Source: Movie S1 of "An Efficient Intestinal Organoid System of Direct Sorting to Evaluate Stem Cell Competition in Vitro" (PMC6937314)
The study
The authors sort Lgr5-EGFP-high stem cells from mouse duodenum directly into Matrigel-containing medium, several cells per V-shaped well so that they form one organoid, and mix stem cells of two colours from different mice to study stem cell competition, including between X-ray-irradiated and non-irradiated cells.

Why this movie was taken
It follows one living mixed organoid from Day 2 of culture. Red is tdTomato, a lineage label switched on by 4-hydroxytamoxifen in Lgr5-expressing cells and inherited by their descendants; cells from the other source are unlabelled and seen only in the transmitted-light image. EGFP is not evident in the frames supplied. The caption does not say whether any cells here were irradiated, or which mice supplied the unlabelled cells. Single panel, time-lapse on a Keyence BZ-X700 fluorescence microscope. The printed clock runs from 0:00 to 39:00, read as hours:minutes, so about 20 min per frame over 118 frames. The yellow bar is a scale bar; its length is not stated.

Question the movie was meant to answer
How do the labelled and unlabelled cells behave, and how are they arranged relative to each other, in a mixed organoid over time?

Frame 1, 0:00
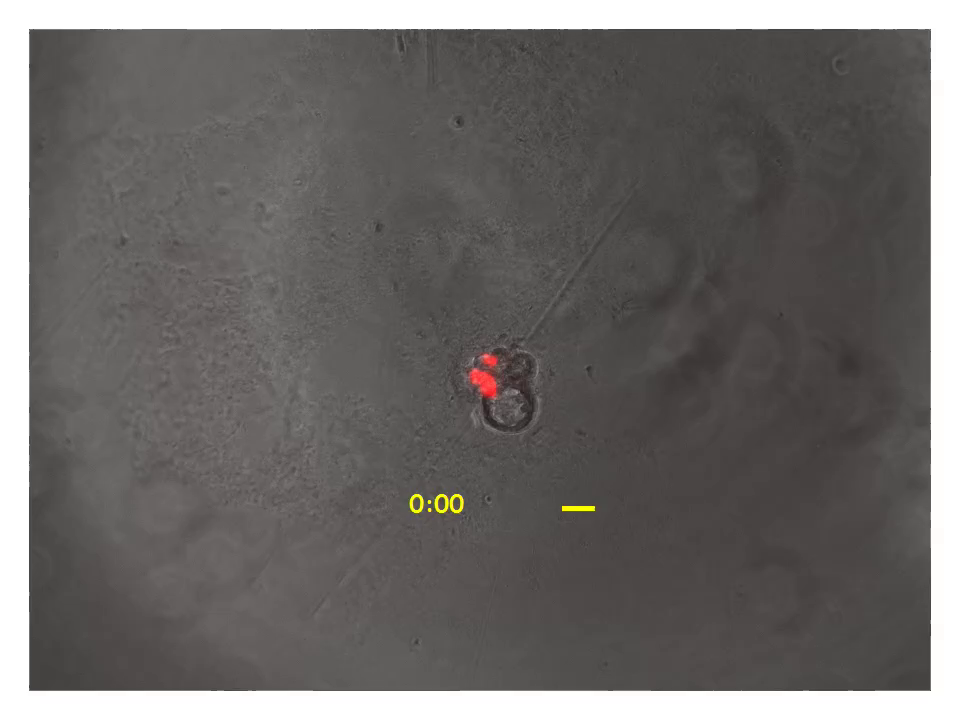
Several sorted Lgr5-high stem cells have come together in Matrigel and by Day 2 are building one small epithelial aggregate. In the intestine, such cells sit at the crypt base, where Wnt, Notch and EGF signals, partly from Paneth cells, keep them dividing. Their descendants compete for limited niche space, so some clones expand as others are lost. In culture, known work shows that these cells polarise with their apical surfaces inward, enclose a lumen and later bud crypt-like domains, making their own Paneth cells. Because tdTomato is inherited, it reports ancestry rather than current stemness, and the movie can test whether labelled and unlabelled families mix, stay apart or displace one another.

The aggregate is still compact and lobed. One unlabelled lobe has a dark, rounded wall around a paler, textured centre, probably an early lumen holding some shed material. The labelled cells are a minority, grouped in one larger and one smaller patch along one flank, beside the unlabelled lobes. This patchiness fits daughters remaining next to their sisters, but cells of like origin may simply have settled together. Some unlabelled cells could also be unrecombined cells from the labelled source. A single frame cannot show which population, if either, has an advantage.

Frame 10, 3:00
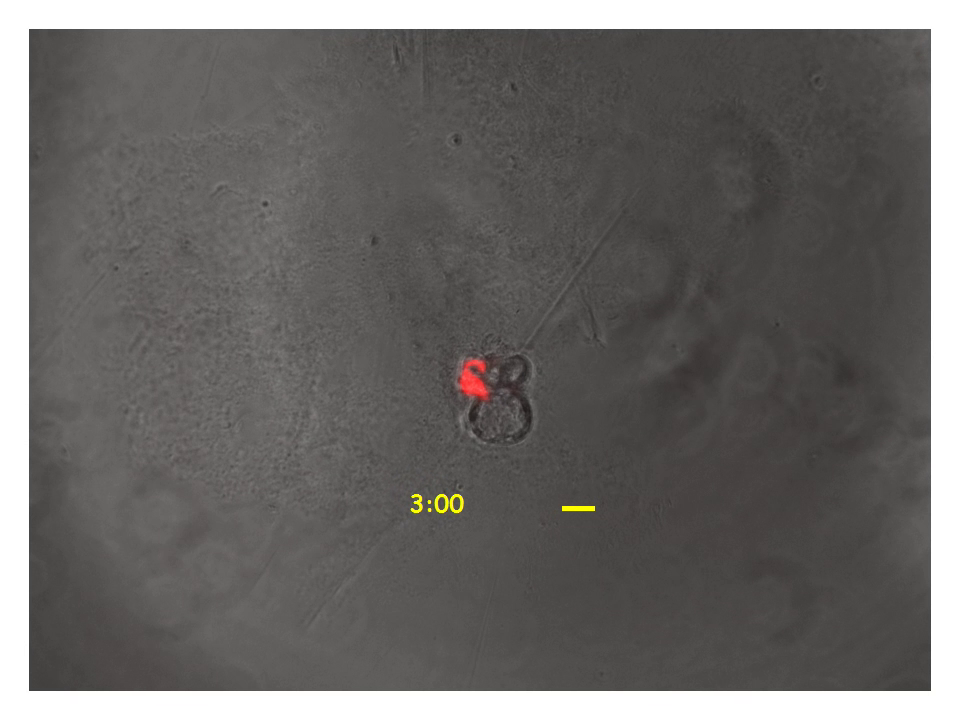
The unlabelled epithelium is expanding around its lumen. The large lobe has become about a fifth wider in three hours and its dark wall looks thinner, while the smaller unlabelled lobe beside it now shows a clearer ring around a pale centre, probably a second lumen. Stretching of the wall at this speed suggests fluid entry more than cell division. In other intestinal organoids, chloride secretion, partly through CFTR, draws water inward while tight junctions hold it there. A change in tilt or focus could exaggerate the difference.

The tdTomato-labelled cells have gone from two patches to one hooked group curving around a small unlabelled space. The two patches touch and part several times in the first two and a half hours, and a firm link is present only at 3:00. They may be reshaping around an unlabelled neighbour or a small lumen of their own, though rotation could also bring the link into view. They remain on their flank, their area is nearly unchanged and they have not visibly spread into the large lobe, so the families still keep apart. The unlabelled lobe's swelling is not evidence of a competitive win.

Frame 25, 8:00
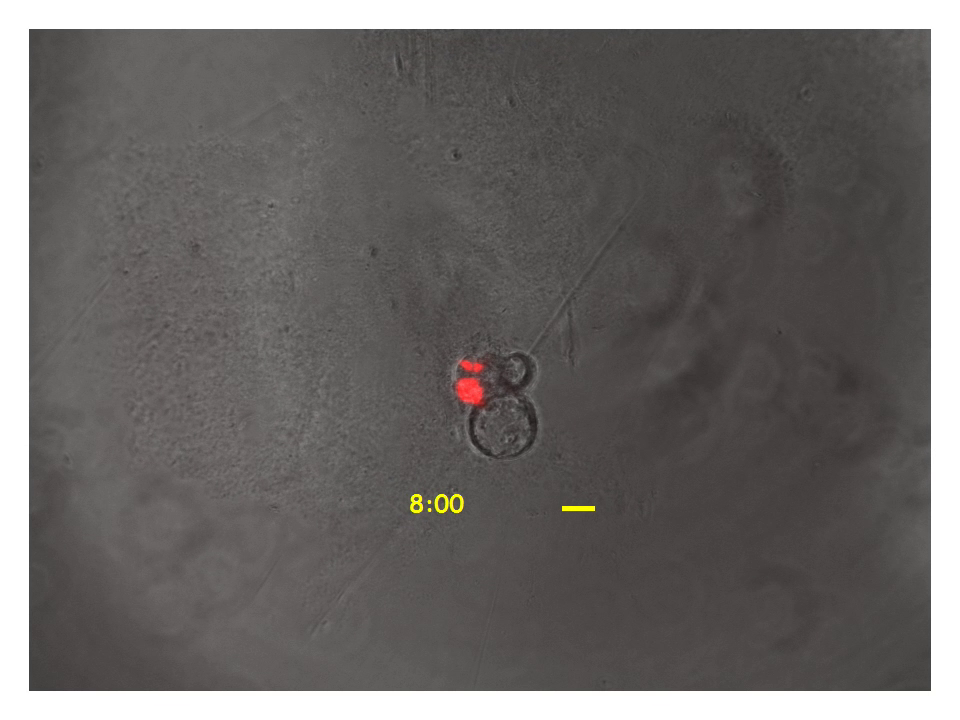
The unlabelled epithelium is inflating into a tense cyst. Between 3:00 and about 5:20 its large lobe lengthens by about a fifth and rounds up, and the wall then stays a thin, smooth ring with little further growth. That fits rising lumen pressure stretching a sealed epithelium, probably eased as cells flatten or the wall yields. Inside, the granular centre has partly cleared to fluid with a few clumps, probably cells or debris shed apically; their origin cannot be told. The smaller lobe's lumen is also clearer, so each lobe seems to hold its own cavity.

The tdTomato-labelled family has separated again, so the link seen earlier was temporary. Between 4:20 and 5:00 the hook breaks into a compact cluster near the junction with the large lobe and a smaller patch that often resolves into two spots, perhaps two cells. Unlabelled tissue lies between them, so the families share this flank. The labelled area has not clearly grown, and neither cell division nor displacement can be identified.

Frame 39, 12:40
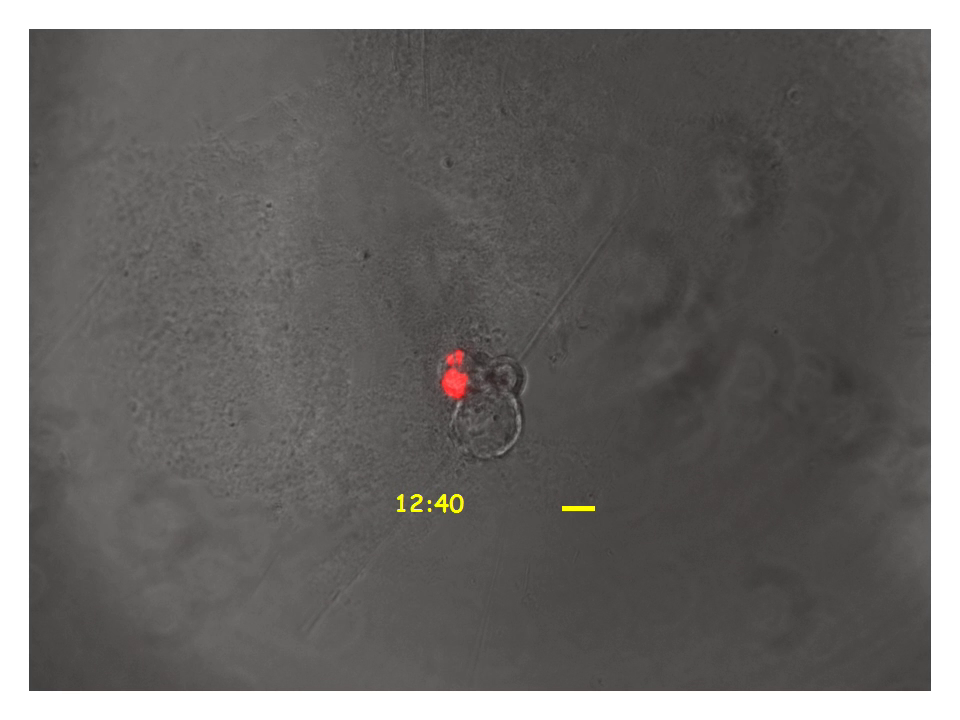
The large unlabelled cyst seems to lose tension and then regain it while the whole organoid turns slightly. Its wall is still smooth and round at 8:40, but by 9:40 it is crinkled and roughly a tenth shorter. In the same hour the labelled flank swings past the ring-shaped lobe by about a fifth of the cyst's width, though the surrounding matrix stays still. The cyst then fills out over two to three hours into a smooth outline of about its earlier length, slightly wider. A quick slackening and slow recovery fits a brief leak that reseals, after which ion-driven fluid entry refills the lumen, but no breach or expelled fluid is visible. The wall also changes from dark to bright, so the organoid probably tilted or changed height as well, and a different view could account for part of the shortening.

The two spots of the smaller tdTomato-labelled patch turn relative to the larger cluster, and the gap between them narrows almost to contact. Cell rearrangement or the same tilting could do this. Labelled area rises by only about a tenth and no labelled cell is visible in the cyst wall, so the refilling says nothing about clonal advantage.

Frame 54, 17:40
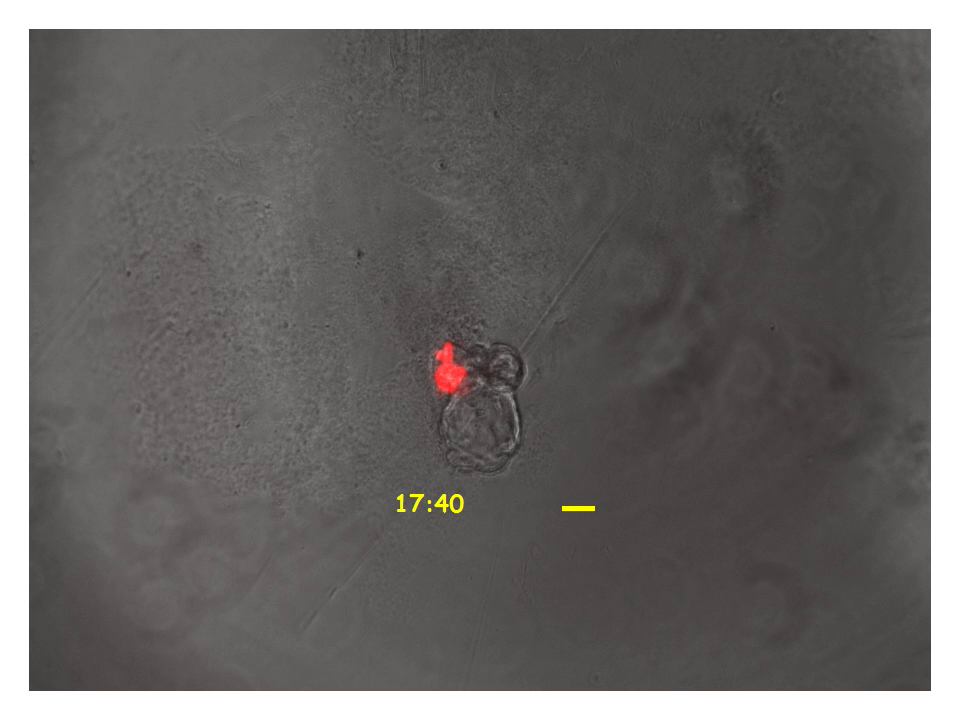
The unlabelled cyst is enlarging again and its wall is no longer uniform. It becomes about a tenth wider and roughly a quarter longer over five hours, still consistent with fluid entry and stretching, though added cells could contribute. From about 15:20 the pole farthest from the labelled cells gains a second contour, and by 17:40 a crescent, which makes up part of the added length, lies outside the rounded inner outline. This may be an outpocketing, a fold or a thicker group of cells. Crypt buds begin as local thickening and bulging in known organoids, but no Paneth or stem-cell marker is visible here, and overlapping wall seen in projection could look similar.

The tdTomato-labelled patches rejoin at 14:40 and stay in contact, a longer-lasting link than the early hook. The labelled area grows by about a fifth in these five hours, and the gain remains when the brief rises in background signal are left out. Division is plausible at this pace, though cells spreading into view would look the same. Labelled cells remain on their flank, so both families are persisting and growing side by side, with no visible displacement.

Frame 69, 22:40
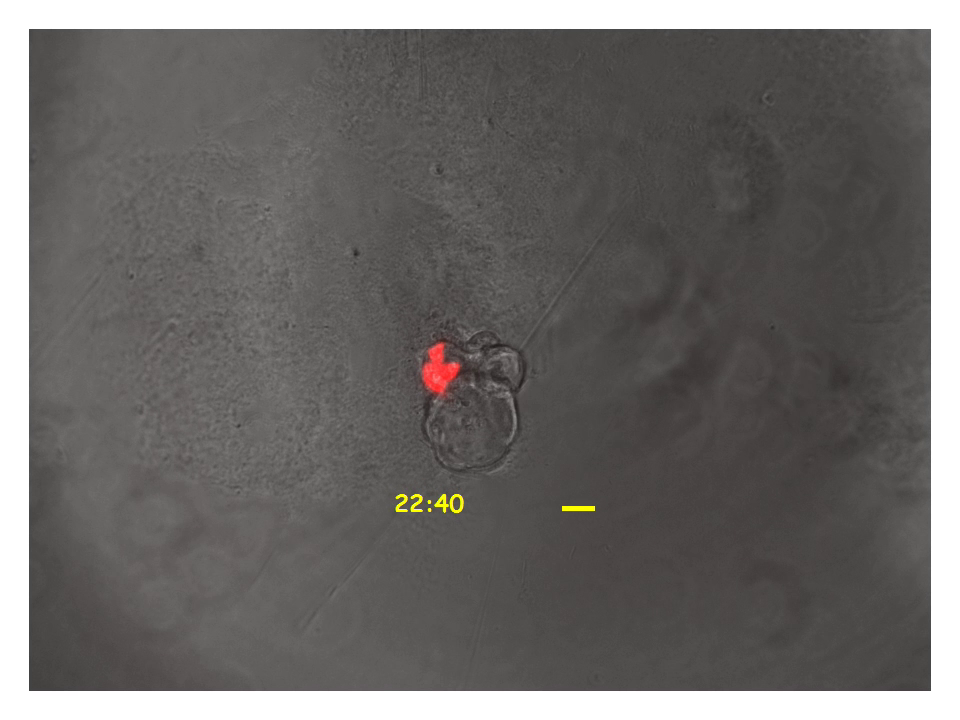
The unlabelled cyst keeps inflating, mostly after 20:00. It becomes nearly a fifth wider but hardly longer, and by 22:40 the crescent at its far pole has merged into a nearly single, smooth outline with a slight shoulder. Lumen pressure probably opened out a fold or shallow pocket there, rounding the cyst. This weakens the earlier crypt-bud reading, since a growing bud should become more distinct, although rotation could also hide one.

New shaping appears among the smaller unlabelled lobes instead. Between the labelled cells and the ring-shaped lobe, a small rounded bump with a pale centre becomes distinct by 21:00 and is a low dome by 22:40. It could be another lumen opening, an early bulge of the wall, or cells about to be shed.

The tdTomato-labelled family stays in one piece while its lobes rearrange into a hook again around an unlabelled space. Its area rises by a little over a tenth, continuing a slow gain that would fit cells dividing about once a day, but no single division can be seen. The cyst has inflated faster, so the labelled share of the organoid's outline is small, about an eighth.

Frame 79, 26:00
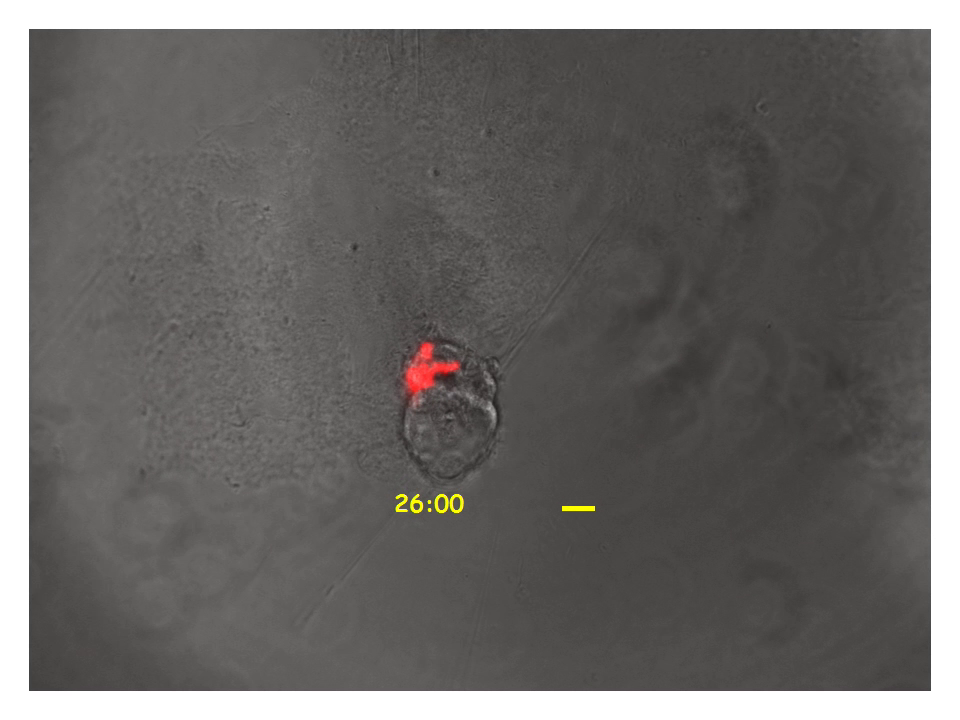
The two families are now interlocking more closely. From 24:20 the tdTomato-labelled cluster stretches one lobe inward above the large cyst, and by 26:00 this is a narrow arm reaching about 40% farther from the flank, with unlabelled tissue on both sides. The labelled cells are probably being drawn out along a wall between lumens, or intercalating among neighbours. The labelled area also rises by about a fifth in just over three hours, which is fast for division alone, so cells spreading out or turning into view probably add to any growth.

The smaller unlabelled lobes reorganise too. The ring-shaped lobe loses its clear ring by about 24:20 and becomes a crumpled bulge, still separate at 25:40; by 26:00 it is no longer distinct, a broad dome spans the labelled cells and the former lobes, and a small knob remains at its side. Neighbouring lumens may be merging, or one lobe may have deflated; the abruptness also fits the organoid rolling.

The large cyst stops enlarging and tapers at its far pole, where an inner contour returns. This reopens the possibility of a pocket or bud there, though a fold remains plausible.

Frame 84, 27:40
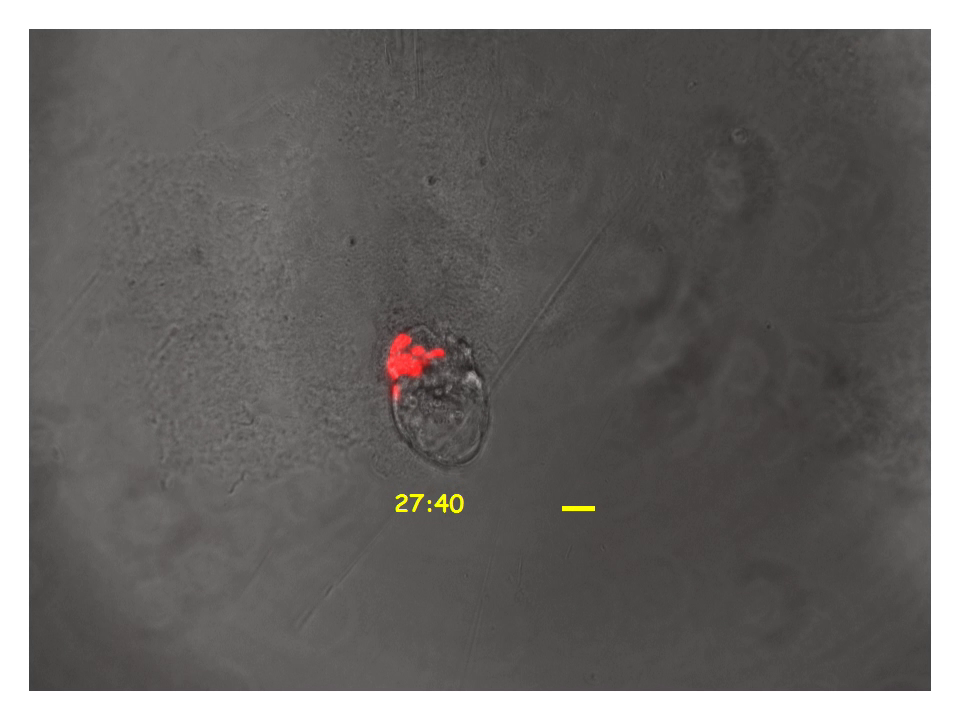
The tdTomato-labelled family now reaches into the large cyst's wall. A faint tail below the cluster at 26:00 becomes a small patch by 26:40, and from 27:00 it is a thin labelled strip lying along the side wall, nearly separate from the cluster. One or a few labelled cells have probably been carried or intercalated into this stretched epithelium, flattening with it. They could also have been there already and come into view by rotation or better focus. The labelled area increases by nearly a fifth in 100 minutes, too fast for division alone, so a changing view or spreading of cells must supply part of it.

The inward arm shortens slightly and breaks into rounded beads by 27:40. Its cells may be rounding up, perhaps before division or shedding, but neither is visible.

In the unlabelled tissue, the far pole smooths again and its inner contour fades, favouring a transient fold over a bud. The bright partition between cyst and upper lobes also blurs, while small round bodies, probably shed cells, show more clearly near it. The cavities may be joining, though overlap could hide an intact partition.

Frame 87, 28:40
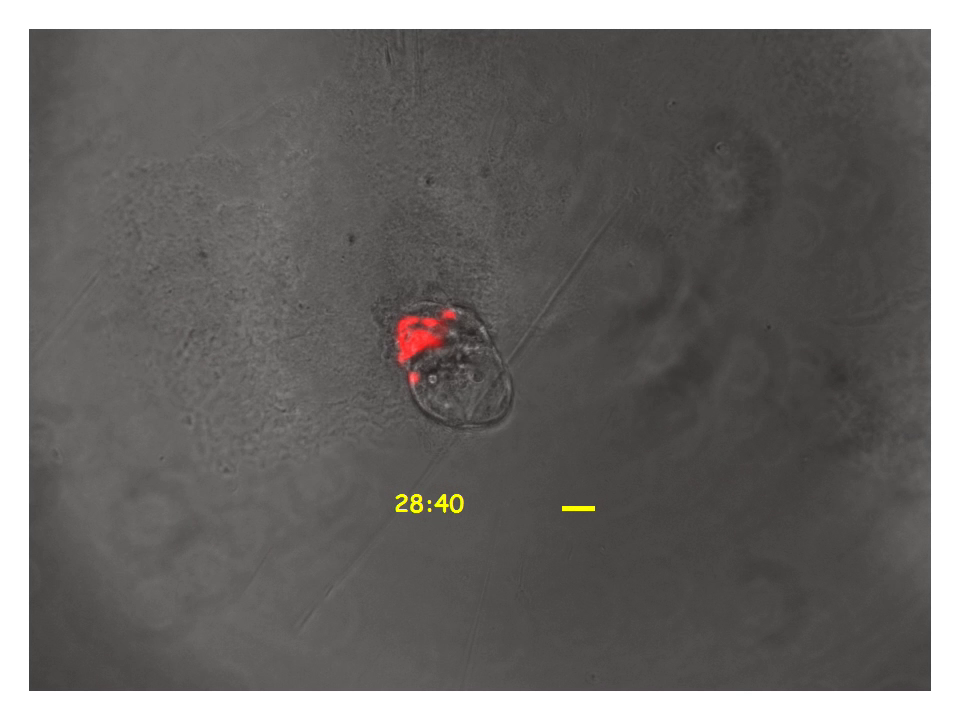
The whole organoid is moving and turning within the matrix, and its outline smooths as it does so. It shifts by about a third of its width in an hour and turns slightly in the plane, while the nearby matrix barely moves. Drifting and spinning of whole organoids is known from chick intestinal cultures in Matrigel (PMC6514079). The crumpled shoulder between cyst and upper lobes smooths out, mostly after 28:00, and by 28:40 a nearly continuous thin wall runs around the far side. The body becomes roughly 10% shorter and wider. Pressure unfolding the notch could do this, but rolling that brings one lobe over the other is as likely. A dark curved band still lies between labelled cluster and cyst, so the cavities are probably not fully joined.

The tdTomato-labelled family is now spread among three places: the main cluster, a spot at the end of the inward arm, now beside the dome's outer wall and nearly detached, and the wall strip, which shortens to a rounded spot clearly apart from the cluster. That rounding weakens my earlier suggestion of flattening with the wall; a seam seen from a new angle, or a cell rounding up, is possible. No division is visible, and the small rise in labelled area may come from the new angle.

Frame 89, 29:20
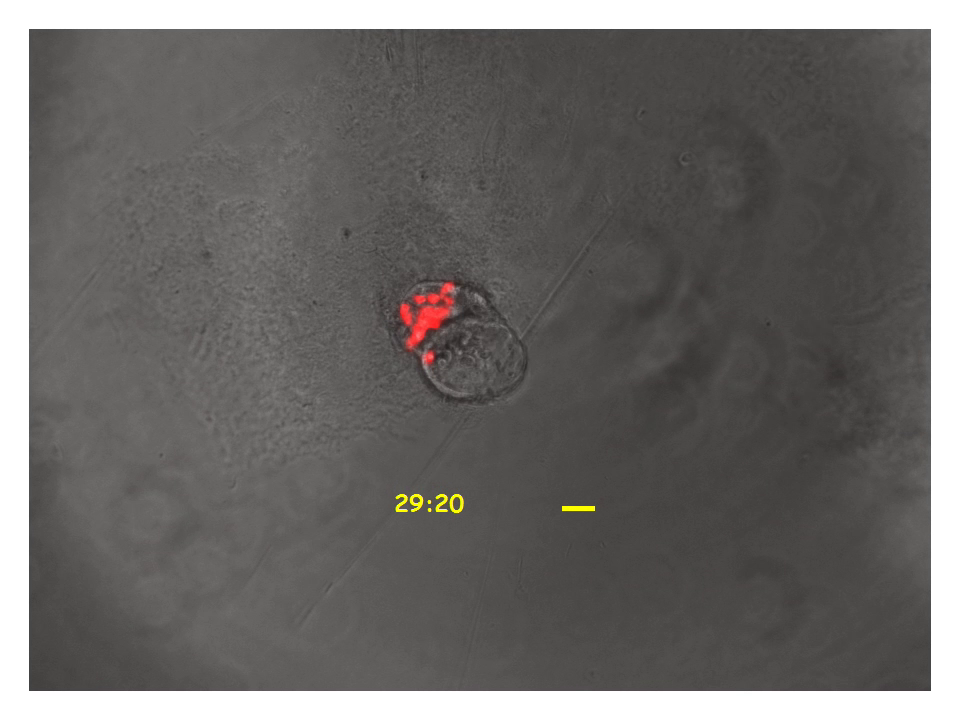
The organoid is still moving and turning, and as it does so two compartments come clearly into view. Within 40 minutes it travels about another third of its width and turns by about ten degrees, with little movement of the matrix. By 29:20 the large cyst has shortened and rounded up. A continuous curved wall separates it from the upper dome, and notches mark the junction on both sides. The partition probably persisted and was hidden by overlap, with pressure in the cyst now bowing it outward, although the turning alone could expose it this quickly.

The tdTomato-labelled family opens from a nearly solid mass into a mosaic. Gaps appear by 29:00 and widen by 29:20, leaving a band along the partition and several rounded spots, probably single cells or small groups, curving around the dome. Unlabelled cells may fill the gaps: in other mouse intestinal organoids neighbours wedge between separating daughter cells, so that lineages intersperse (PMC6023609). The labelled cells may instead partly line a small lumen. Forty minutes is too short for division to create this many cells and the labelled area hardly changes, so spreading, a new viewing angle or sharper focus is likelier. The separate spot stays in the cyst wall beside the junction, which supports real, though limited, mixing there.

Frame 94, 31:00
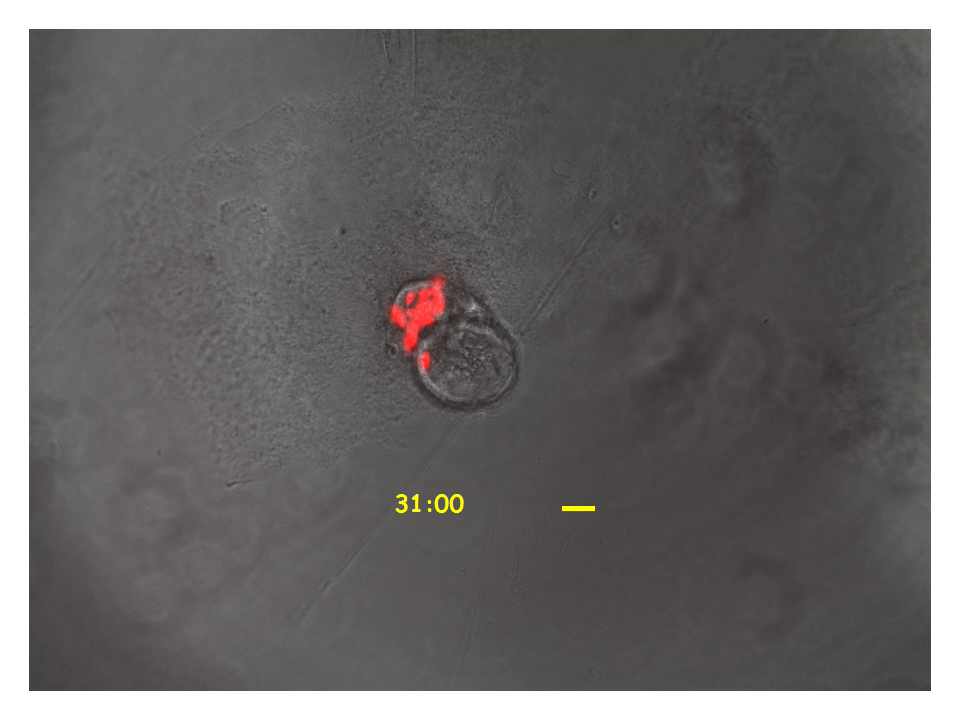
The organoid is settling into two distinct compartments and has stopped travelling. The large cyst changes from a wide oval to a nearly circular body without clearly enlarging, as expected when lumen pressure evens out tension in a closed epithelium. A second contour on its far side at 30:00 is gone by 31:00, so it was probably a transient fold or overlap. The wall next to the dome becomes a sharper, continuous arc, which strengthens the reading of a persistent partition, although some tilt may contribute. Small rounded clumps remain in the cyst, probably shed cells held in the lumen.

The tdTomato-labelled mosaic closes up again, mainly between 30:00 and 30:20, into a broad mass with a few gaps and a stalk running along the flank toward the junction. The cells may be packing together, or layers may now overlap in projection. Labelled area is up by just under a tenth once the rising background is discounted, a change too quick for division to explain by itself. The separate labelled spot stays in the cyst wall and lengthens along its curve by 30:40. This fits one or a few integrated epithelial cells conforming to the wall, and makes flattening plausible again after my doubts at 28:40.

